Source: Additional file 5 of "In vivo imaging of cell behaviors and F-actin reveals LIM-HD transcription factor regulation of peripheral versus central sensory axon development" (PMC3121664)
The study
The authors film single Rohon-Beard (RB) sensory neurons in living, anaesthetised zebrafish embryos, and test how LIM homeodomain (LIM-HD) transcription factors influence axon behaviour. An RB neuron normally has ascending and descending central axons, which run lengthwise in the spinal cord, and one peripheral axon, which innervates the skin.

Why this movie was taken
It belongs to the set showing RB neurons with disrupted LIM-HD activity. The embryo was injected at the one-cell stage with mRNA for DN-CLIM, a dominant negative LIM cofactor, so DN-CLIM is expressed throughout the embryo. Labelling is mosaic: the neuron expresses TagRFP-CAAX, a membrane-targeted red fluorescent protein driven by the -3.1ngn1 element, shown here in greyscale; it outlines the whole cell and does not report actin. Single panel, confocal projections, dorsal-lateral view, anterior to the left. One frame per minute, about 340 min, from about 18 to 23.5 hours post-fertilization. Clock in minutes; scale bar 25 µm.

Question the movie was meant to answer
How do the cell body and axons of an RB neuron behave over time when LIM-HD activity is disrupted?

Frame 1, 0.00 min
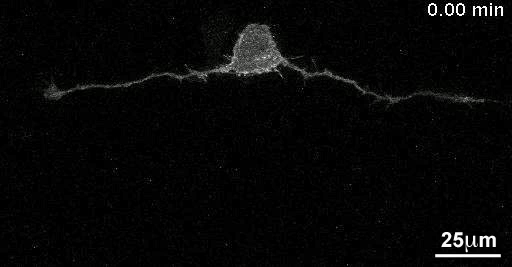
This Rohon-Beard neuron has already built its two central axons but shows no peripheral axon. RB cells are the embryo's early touch neurons: their central axons carry signals lengthwise through the dorsal spinal cord, while a peripheral axon, arising from the soma or a central axon, leaves the cord and branches in the skin. These arbors therefore depend on different guidance responses within one cell. LIM-HD factors such as Islet1 act with CLIM (Ldb) cofactors, which bridge them into transcriptional complexes. DN-CLIM probably occupies their LIM domains without allowing bridging, so many LIM-HD proteins should be affected at once. Because the whole embryo carries it, a defect could also originate in surrounding tissue.

The membrane label shows an ascending axon reaching about 70 µm anteriorly and ending in a splayed growth cone with fine filopodia, so it is probably still advancing. The descending axon runs at least 80 µm and fades near the field's edge, its tip unresolved. Central outgrowth has thus proceeded despite the disruption. Short filopodia project from the base of the soma and proximal axons, so these membranes are actively protrusive. Whether any protrusion becomes a peripheral axon is the open question; at 18 hours, its absence could still mean delay.

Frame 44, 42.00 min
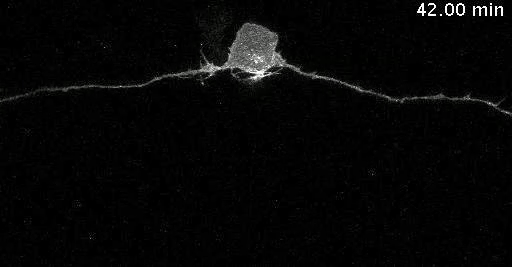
The neuron is still extending both central axons while its soma explores locally without committing to a peripheral axon. The ascending growth cone advances about 18 µm in the first half hour, roughly 40 µm/h, and then leaves the field. The descending tip, unresolved earlier, shows as a small growth cone by 13 min and passes out of view around 30 min. Both shafts lose kinks, probably because the growth cones pull on them and adhesions to the cord shift. Central outgrowth machinery therefore still works under DN-CLIM.

From about 13 min, the soma's ventral membrane bears a recurring tuft of filopodia, brightest at 42 min, when many lie along the soma base. The label marks membrane, so this brightness means folded or crowded membrane, not actin. Filopodia also cluster on the proximal ascending axon. These sites could initiate a peripheral axon, but none has become a stable process, so delay and failure remain indistinguishable. Bright spots within the soma are probably Golgi or endosomes.

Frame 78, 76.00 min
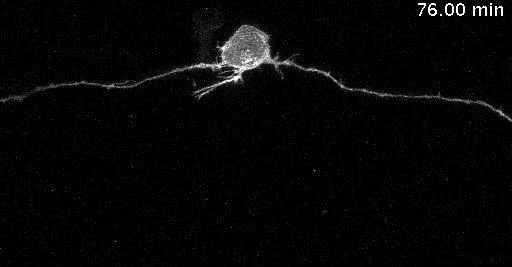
The soma's ventral protrusions are changing from a flat tuft into a polarised outgrowth, the best candidate so far for a nascent peripheral axon. Until 53 min the filopodia lie along the soma base. At 59 min a dim filament shows about 20 µm ventrally and anteriorly, but no membrane visibly links it to the tuft and it fades within a few minutes; it could be a filopodium dipping out of the imaged depth or part of another cell. A sturdier process then leaves a bright node from about 64 min, reaching roughly 20 µm by 74 min. By 76 min two roughly parallel processes leave this node, which sits on a short stalk below the soma. The node's displacement suggests that membrane, not just single filopodia, is being pushed or pulled outward, probably by actin-driven protrusion and adhesion. A lasting axon would also need microtubules to invade, which this label cannot show.

DN-CLIM therefore does not prevent this soma from starting a ventral process; whether it can stabilise the process or reach skin remains open. Other sites still explore: filopodia disappear from the proximal ascending axon but appear on the proximal descending axon. The soma rounds up, perhaps as tension or contacts with neighbours change.

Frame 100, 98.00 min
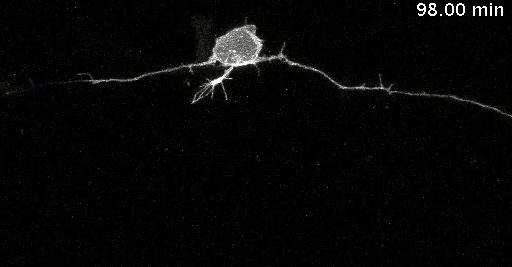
The ventral process almost collapses back to the soma and then rebuilds as a growth cone on a longer stalk, which makes it a stronger candidate for a peripheral axon. At 81 min the node, about 5 µm below the soma, throws filopodia anteriorly, ventrally and posteriorly at once. All but the anterior ones are soon lost: one sweeps roughly 25 µm anteriorly by 83 min, and by 85 to 86 min a single straight process leaves almost directly from the soma, with hardly any stalk. From about 88 min a bright node separates again and moves outward, another filopodium curves ventrally at 94 min, and by 98 min the node lies about 8 µm from the soma and carries a fan of filopodia, probably sampling adhesion or guidance cues. Net growth over the interval is only a few micrometres, far slower than the earlier central growth cone. What persists is therefore the site on the soma rather than the stalk itself, perhaps because local actin regulators or membrane supply stay concentrated there.

Filopodia along the anterior soma base are largely lost by 94 min, perhaps because the growing process outcompetes neighbouring sites for membrane and cytoskeleton. DN-CLIM thus permits both initiation and growth cone assembly here; exit from the cord remains untested. The descending axon still makes brief side filopodia. The ascending axon's distal fading could be loss from the imaged volume, so it does not establish retraction.

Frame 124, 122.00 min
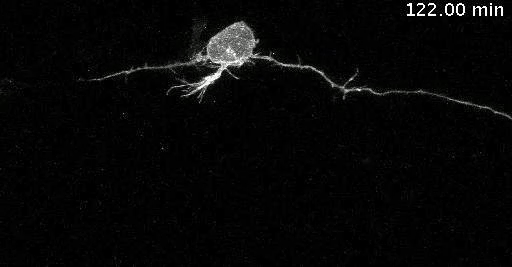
The ventral growth cone is now exploring more than advancing. Its filopodia thin to a few by 102 min, then multiply into a broad fan by 118 min, while its thick core lengthens and the process makes only a few micrometres of net progress. Long filopodia probe ventrally from 110 to 118 min, but by 122 min most of the fan points anteriorly and ventrally again. Protrusion is thus vigorous; probably adhesion, directional cues or microtubule entry limit advance. A pause at a choice point would look the same, so this is not yet evidence of a DN-CLIM defect.

Protrusion also resumes elsewhere: filopodia curl ventrally from the posterior soma base at 102 min, arise where the ascending axon meets the soma around 110 min, and extend posteriorly from the ventral stalk's base by 118 min. Their return weakens my earlier suggestion that the ventral process suppresses neighbouring sites. The descending axon forms a forked protrusion near its bend, but it has not become a stable branch.

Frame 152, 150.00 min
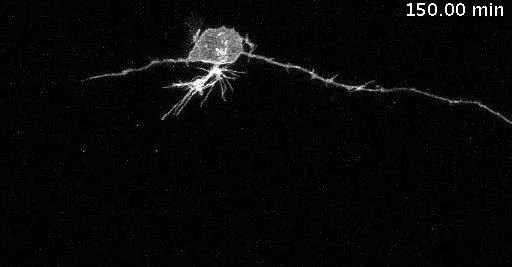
The ventral process is spreading its protrusive activity along its length instead of advancing as one growth cone. At 127 min its filopodia still run together anteriorly and ventrally. By 131 min they are shorter and fan ventrally, and by 141 min a second cluster projects posteriorly and ventrally from the proximal stalk. Filopodia peak at about 145 min. By 150 min two bright nodes persist, and a few long, nearly parallel filopodia carry the distal reach to roughly 27 µm from the soma, while the distal node itself sits only about 10 µm away, hardly farther than before.

Actin-driven protrusion is probably plentiful, while adhesion or microtubule entry fails to consolidate one direction. The two nodes could be an early fork, or simply a growth cone searching at a choice point. Without a control, neither can be attributed to DN-CLIM.

The descending axon loses its forked protrusion and its bend straightens by 136 min, probably under tension. The soma becomes angular and extends short protrusions posteriorly, so exploration is not confined to its ventral side.

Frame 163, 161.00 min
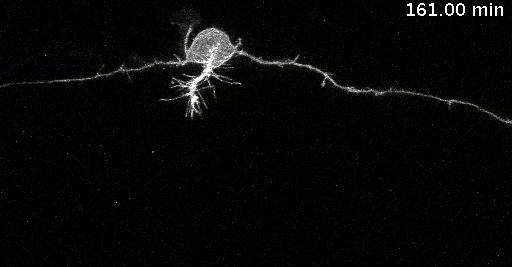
The ventral process is now choosing one direction and consolidating it, turning a filopodium into a new leading segment. Until 155 min its filopodia still fan in several directions, and a posterior group reaches its longest extent around 157 min before shortening. Meanwhile one ventrally directed filopodium thickens from about 155 to 159 min, and by 161 min it carries a bright, bushy growth cone. The distal core now lies about 14 µm from the soma, up from 10 µm, although the long anterior filopodia have gone. This resembles the engorgement step of axon growth, when microtubules and organelles enter a stabilised protrusion, but the label cannot show them. Bright membrane inside the soma lines up with the stalk, perhaps Golgi or endosomes supplying it, though overlap in projection is possible.

The posterior node did not become a branch, which favours searching over forking. The ascending axon reappears to the field's edge within two minutes, too fast for regrowth, so its earlier fading was not retraction. The descending axon bends again near a ventral side protrusion, probably under local traction.

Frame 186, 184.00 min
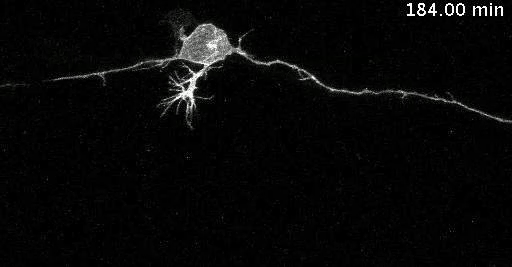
The ventral process fails to hold the direction it seemed to have chosen, so it is again protruding without net growth. From 165 to 169 min the growth cone throws long filopodia anteriorly, ventrally and posteriorly. By 173 to 176 min it has narrowed into a slender ventral shaft ending in paired filopodia that reach about 25 µm from the soma. The tip then shortens to about 19 µm by 180 min and partly re-extends by 184 min, but the bright core has drawn back to about 11 µm, where it again bears a radial fan. My reading of consolidation at 161 min was therefore premature.

The leading segment was probably too weakly adherent, or too poorly supported by microtubules, to resist retraction. Repulsion by local cues would look similar.

The bright membrane in the soma condenses into a patch no longer continuous with the stalk, weakening my suggestion of aligned supply. Both central axons persist and make only transient side filopodia, so the instability is mainly in the ventral process.

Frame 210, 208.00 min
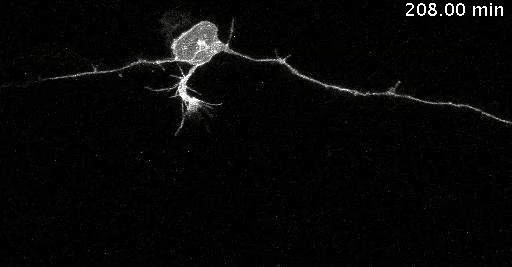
The ventral process is rebuilding and thickening its shaft, but its leading edge still has no settled direction. At 188 min its filopodia lean mostly anteriorly; a faint ventral extension then lengthens by 192 min while another filopodium curls posteriorly. By about 194 min the core again lies about 15 µm from the soma, the position reached at 161 min and then lost, and by 196 min it has thickened and bent posteriorly. At 200 min the longest filopodia arise near the shaft's base. The core holds its distance through 208 min although single tip filopodia come and go, so the regained segment is now more stable than before, even without further advance.

The tip now carries a diffuse, veil-like sheet beside a long ventral filopodium. This could be a lamellipodium spreading on a more adhesive surface, or a growth cone turning in depth, perhaps toward the edge of the cord; projection blur cannot separate these.

The descending axon holds a side protrusion at roughly one site from 188 min, longest at 200 min, yet no branch forms. The anterior soma protrudes, then smooths by 208 min.

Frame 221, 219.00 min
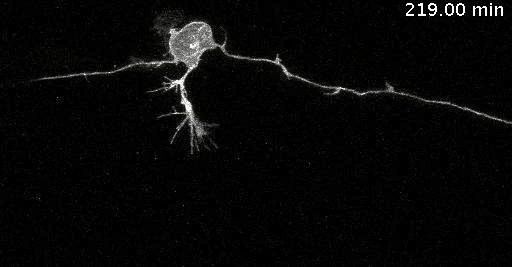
The ventral process is now turning its diffuse leading sheet into new shaft, its most convincing advance so far. The sheet seen at 208 min breaks into filopodia by 212 min, some curving anteriorly. By 215 min it has narrowed into a dense ventral segment while the long posterior filopodium is lost, and by 219 min a new fan opens beyond it. Dense membrane that ended about 15 µm from the soma now leads into a growth cone centred near 25 µm, with filopodia reaching about 35 µm. That brief pace, about 10 µm in 11 min, exceeds the earlier central growth cone's, although reorientation in depth could exaggerate it.

This sequence fits protrusion, engorgement and consolidation, probably with microtubules entering. DN-CLIM therefore does not block such bursts, but the reversal after 161 min warns that this gain may not last.

A second filopodial cluster persists anteriorly on the proximal stalk, so protrusion is still not confined to the tip. The descending axon gains a short side process lying along its shaft, not yet a branch.

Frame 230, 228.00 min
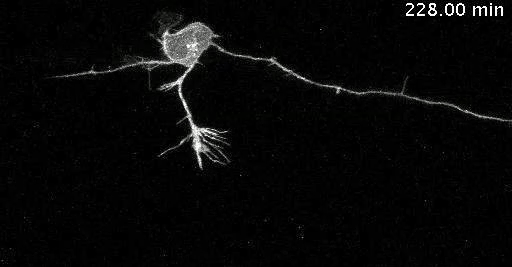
The ventral process is keeping the ground it gained and turning it into axon shaft. The growth cone's neck moves about 8 µm further from the soma in nine minutes, close to the earlier central growth cone's pace, and filopodia now reach about 40 µm. Behind it the lumpy, filopodia-bearing segment becomes a smooth, slender shaft with one short side filopodium left. This fits consolidation, in which actin protrusion subsides as microtubules are bundled. The advance after 219 min has therefore not reversed as the one after 161 min did.

The leading sheet stays diffuse until 225 min, then resolves into crisp posterior filopodia around a thick ventral finger by 227 min. It may have been closely packed filopodia, or the cone may have shifted in depth.

The proximal cluster gathers into an anterior side process about 14 µm long by 225 min, then shortens, so no branch is established. Filopodia flare briefly on the proximal ascending axon, and a new dorsal one appears on the descending axon, while the soma's anterior side indents.

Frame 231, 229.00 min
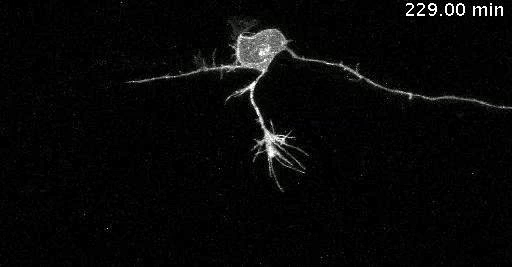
The ventral growth cone is holding its position while renewing its filopodia. The whole neuron's jump is a field shift rather than migration, since the soma and axons move together. Measured from the soma, the neck and dense core are nearly unchanged, but the thick ventral finger gives way to slender filopodia reaching about 48 µm, roughly 8 µm beyond its old tip. The roughly 15 µm anterior filopodium is gone, replaced by short protrusions. This is fast for one minute, so an unrecorded pause during repositioning is possible.

Probably actin filopodia are sampling ahead while the core stays anchored; no new shaft has been consolidated, but the earlier gain holds.

The proximal side process re-extends from about 8 to 12 µm and curves ventrally, so it persists as a possible branch. In contrast, the descending axon loses its dorsal filopodium, and the proximal ascending axon swaps a ventral filopodium for dorsal ones. The ascending axon still fades at about the same distance, despite more anterior field, consistent with leaving the imaged depth.

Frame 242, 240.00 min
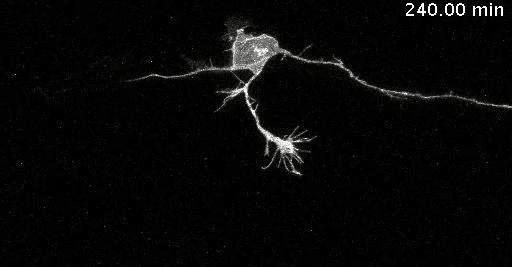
The ventral growth cone is now turning posteriorly, by building two leading lobes and keeping only one. By 231 min a posterior arm thickens beside the ventral core, and at 235 to 236 min the two lobes stand side by side, each with its own filopodia. The ventral lobe then thins, and by 240 min it remains only as a slender side process, while dense membrane leads continuously into a single posterior growth cone. The core shifts roughly 7 µm posteriorly but stays about 31 µm from the soma, so this is redirection rather than advance.

Probably adhesion or microtubule entry favoured the posterior lobe while the ventral one lost support; a local ventral repellent would look similar. The shaft behind stays intact, so the earlier gain still holds.

The proximal side process becomes a bushy filopodial cluster by 235 min, then sparser with a longest filopodium near 14 µm. It persists, but without a consolidated shaft. Filopodia on the proximal descending axon appear ventrally, then dorsally, and remain exploratory.

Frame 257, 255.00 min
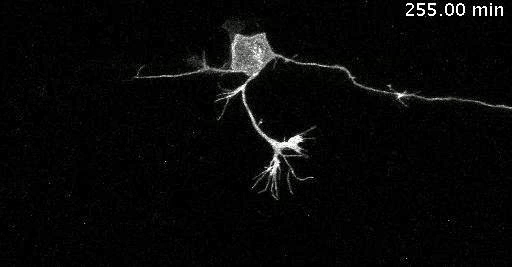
The ventral growth cone is now splitting into two, so its posterior turn was not a final choice; my reading that it kept only one lobe was premature. New filopodia bundle along the cone's ventral margin by 245 min, beside the old slender side process rather than from it, and by 247 min they share their own dense base. By 255 min the shaft forks about 31 µm from the soma into two arms roughly 8 to 10 µm long: a compact, thick posterior one and a ventral one with long filopodia reaching about 50 µm.

Probably both lobes have found adhesion and perhaps microtubule support. In other work, peripheral RB axons do branch by growth cone splitting, so this looks like normal branching behaviour that DN-CLIM permits, if both arms survive.

The proximal cluster persists without forming shaft, and filopodia along the shaft come and go. On the descending axon, protrusion at the bend fades by 250 min while a filopodial node builds farther posteriorly.

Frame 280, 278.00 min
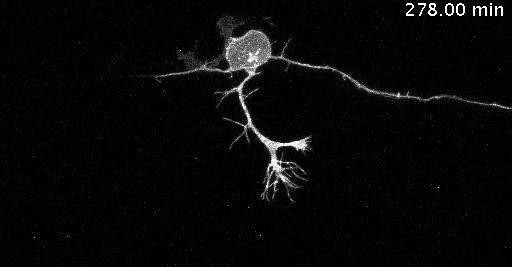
The ventral process is keeping both arms of its split, which strengthens the case for a real branch point. The fork stays about 31 µm from the soma, and the posterior arm remodels from a stubby fan into a slender neck with a compact growth cone, lengthening by roughly 4 µm, mostly before 267 min. The ventral arm thickens at its base but keeps exchanging long filopodia without clear net advance. Microtubules have probably entered both arms, though neither is growing fast.

Protrusion resumes midway along the shaft, close to where brief filopodia stood around 245 to 253 min: a short filopodium at 263 min becomes a radial cluster by 274 min, then thins to a few by 278 min. Consolidated shaft is therefore still competent to protrude, perhaps at preferred sites, but no interstitial branch has formed. The proximal cluster also shrinks, making it a weaker branch candidate.

The descending axon's node fades, and filopodia flare at its bend from 267 to 270 min before regressing as the bend straightens. The soma rounds up, probably as tension or neighbour contacts change.

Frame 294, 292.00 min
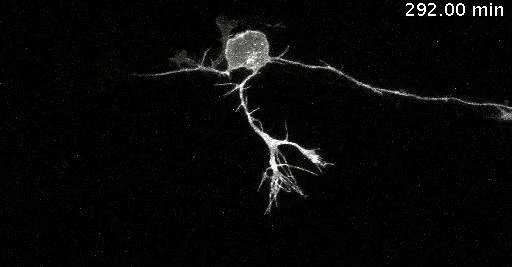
The posterior arm is now growing and turning ventrally, while its ventral sister searches without consolidating. The posterior growth cone tilts by 283 min and stretches into a wedge by 285 min; by 292 min its neck is a longer, curved shaft and its core lies about 17 µm from the fork, up from 11 µm. The ventral arm's base stays put beneath a changing fan of filopodia.

One ventral-arm filopodium reaches the posterior growth cone and appears to touch it from 285 to 290 min, then separates by 292 min, if this is not projection overlap. In related zebrafish touch neurons, trigeminal peripheral axons repel one another as they arborise in skin (PMC2805760); here neither arm collapses, so repulsion is not demonstrated.

The midshaft cluster disappears by 283 min, confirming it was transient, and short filopodia return nearby by 290 min. The proximal cluster persists without shaft.

From 287 min a growth-cone-like structure enters along the descending axon from posteriorly, probably a neighbouring RB cell's ascending axon following it.

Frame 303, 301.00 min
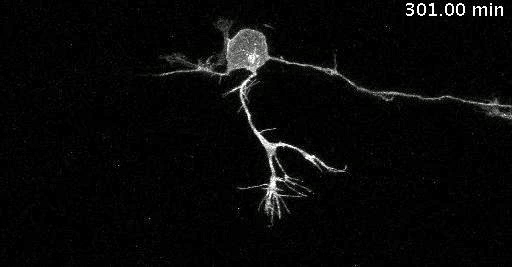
The ventral arm is now consolidating, while its posterior sister narrows to probe with a slender tip. At 292 min filopodia still arise close to the fork, but from 297 min they clear from there and a smooth shaft roughly 12 µm long emerges, carrying a broad fan at its end. Its reach grows by about 5 µm. My reading of this arm as merely searching no longer holds; probably its filopodial base has been invaded and bundled by microtubules. A thin strand beside it bears its own small cluster and could be a side branch or a long filopodium.

The posterior growth cone stretches out between 293 and 298 min, then slows and hooks at its tip. Its dense core stays about 16 µm from the fork, so this is exploration ahead of the shaft rather than consolidated growth. The slimming could mean faster-growth morphology or partial collapse.

Filopodia on the proximal stalk swing posteriorly, then largely shorten. The presumed neighbouring growth cone edges anteriorly along the descending axon, consistent with fasciculation.

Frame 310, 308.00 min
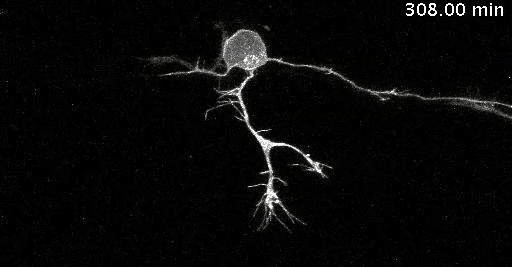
Both peripheral-like arms are now converting exploratory protrusion into shaft. In the posterior arm, the slender hooked tip shortens between 303 and 305 min as the dense core moves from about 16 to 21 µm from the fork and opens a compact new growth cone. This favours local engorgement over collapse: the probing extension was probably partly withdrawn while membrane, and perhaps microtubules, filled the neck behind it. The ventral arm's core advances by a similar amount, with its fan carried ahead. The thin strand beside it disappears by 305 min, so it was a long filopodium, not a side branch.

The proximal stalk remains protrusive, now mostly anteriorly, with one hooked filopodium near 15 µm but no new shaft. DN-CLIM therefore permits simultaneous growth of sister arms here.

The presumed neighbouring growth cone spreads roughly 10 to 15 µm farther anteriorly along the descending axon, supporting fasciculation. A second, dimmer process beside the ascending axon also lengthens anteriorly. It began as a hazy patch on the proximal ascending axon, distinct by about 230 min, and matches in brightness the dim labelled cell against the soma's anterior-dorsal face, from which faint strands now run toward it. It is therefore probably that neighbour's own ascending axon, not a branch of this neuron, though overlap in projection leaves its origin unproven.

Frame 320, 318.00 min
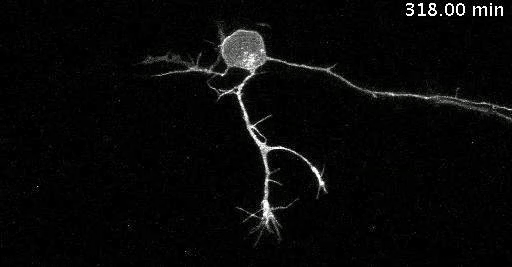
Both sister arms are consolidating new shaft, and the posterior arm again does so by keeping only part of a much longer probe. Between 310 and 316 min its growth cone slims and sends a thin ventral and posterior extension to about 45 µm from the fork. This is lost within two minutes, yet the dense core ends near 27 µm, up from about 21 µm, with a small, compact tip. Probably an actin-rich probe lost adhesion while microtubules and membrane secured the neck behind it.

The ventral arm's filopodia bunch together at 310 to 311 min, then reopen as a broad fan as its core moves from about 20 to 25 µm from the fork. Its side filopodia cross the gap toward the sister arm and then shorten, without clear contact, so self-repulsion remains undemonstrated.

The proximal stalk's several filopodia give way to one thicker anterior process that curls dorsally, a stronger but unproven branch candidate. The descending axon loses filopodia at its bend, while the presumed neighbouring growth cone edges anteriorly along it.

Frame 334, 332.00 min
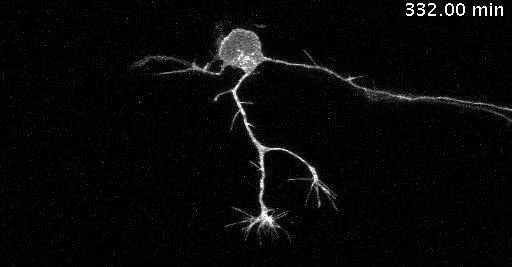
Both sister arms now favour exploration over shaft growth. The posterior arm gives back some of its gain: its compact tip opens into long ventral filopodia by 323 min, while the dense core settles at a swelling farther back, about 23 µm from the fork rather than 27 µm. My reading that this whole neck was secured was therefore partly premature. By 332 min a splayed fan reaches about 38 µm, so this is partial withdrawal with renewed probing, not collapse. Probably adhesion or microtubule support failed only in the newest segment.

The ventral arm holds its gain, adding perhaps 2 µm as its growth cone spreads into a broad, dense fan. The fork remains intact.

The proximal process uncurls by 323 min and shortens to about 8 µm, weakening it as a branch candidate. A filopodium just distal to it reaches about 13 µm by 326 to 329 min and is already shortening by 332 min, so it too is exploratory.

The presumed neighbouring growth cone moves roughly 25 µm anteriorly along the descending axon, its fastest advance so far, further supporting fasciculation.

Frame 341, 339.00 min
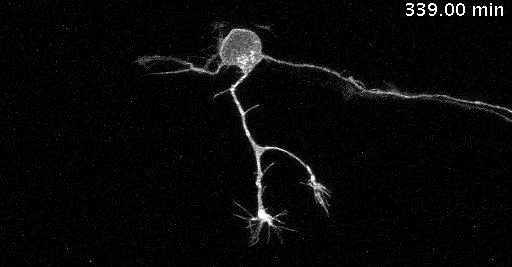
Both sister arms end the movie still searching, holding the shaft they have built without adding more. The fork is intact, and the dense core of each arm stays within a few micrometres of its earlier distance from it. The posterior growth cone loses its filopodium toward the sister arm by 333 min, then gathers its splayed fan into a ventral bundle by 339 min without gaining reach. This could precede engorgement, but the movie ends too soon to tell. The ventral growth cone spreads long filopodia until about 337 min, then becomes more compact with fewer and shorter ones.

Shaft filopodia are replaced within minutes; the proximal process persists but builds no shaft. The presumed neighbouring growth cone edges anteriorly by several micrometres, fitting fasciculation.

Over the movie, this DN-CLIM neuron kept both central axons and slowly built a forked, peripheral-like process through repeated reversals. DN-CLIM did not block initiation or branching here; skin entry is not shown, and this one neuron cannot by itself tie slowness or instability to DN-CLIM.

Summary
A Rohon-Beard neuron builds arbors with different destinations from one soma: central axons along the cord and a peripheral axon to skin. At 0 min this DN-CLIM neuron had both central axons but no peripheral one. Its ascending growth cone advanced about 40 µm/h, and both central tips left the field by about 30 min. From 13 min, filopodia gathered ventrally on the soma. A node and stalk formed by 76 min, nearly collapsed at 85 min, and were rebuilt as a growth cone by 98 min, which then searched with little net growth. An advance at 161 min was partly reversed by 184 min, regained by about 194 min and held. At 208–228 min the process lengthened rapidly, from about 16 to 32 µm, and its shaft smoothed. The growth cone split by 255 min about 31 µm from the soma, and both arms lasted to 339 min, each with its core about 25 µm beyond the fork. Growth was probably limited by adhesion and microtubule support rather than by protrusion, but the membrane label reports neither.

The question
The movie answers partly. The soma stays in place, changes from tapered to rounded, and protrudes intermittently. Both central axons persist (0, 150, 339 min), with transient side filopodia and no stable branch; their later tip behaviour is out of view. A ventral process initiates from the soma, stalls and reverses (76–208 min), then extends and forks (228, 292, 339 min). This neuron therefore can start and branch a peripheral-like axon despite DN-CLIM. The study's companion movie of normal peripheral axon development gives a comparison: one neuron there also searches beside the cord, but for only about 45 min, then grows at roughly 60 µm/h and splits its growth cone. Searching and splitting are thus normal behaviours; the roughly 130 min search and later pauses here look prolonged. In another DN-CLIM movie the neuron makes no peripheral axon in 334 min while its central axons grow, so outcomes vary between cells. Single neurons cannot establish the size of the effect. The process's identity and skin entry are unproven, residual LIM-HD activity is possible, and whole-embryo expression leaves open whether any effect is cell-autonomous.

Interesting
First, protrusion differs within one cell: the ventral process repeatedly overextends and withdraws, while the central axons stay comparatively quiet. This could mean compartment-specific adhesion or cytoskeletal control. I am confident of the difference, not its cause. Film more control and DN-CLIM neurons with actin and EB3 markers, and express DN-CLIM in single RB cells.

Second, bright internal membrane lies near the soma's ventral side at 150 min and above the stalk at 292 and 339 min. Golgi or endosomes may supply the new axon, though the patch was not aligned throughout and projection could mislead. My confidence is low. Label Golgi, endosomes and centrosome, then ask whether their position precedes outgrowth.

Third, other processes follow this neuron's established central axons. A presumed neighbouring growth cone tracks the descending axon from 287 min, advancing fastest at 318–332 min (about 25 µm), and two strands are visible posteriorly at 339 min. A dimmer process runs beside the ascending axon, hazy from about 230 min and elongated by 308 min, probably from the dim cell touching the soma's anterior-dorsal face. Central RB axons are known to fasciculate with one another (PMC5397401). My confidence is moderate; origin and contact are unresolved. Label neighbours in different colours and ablate the descending axon.

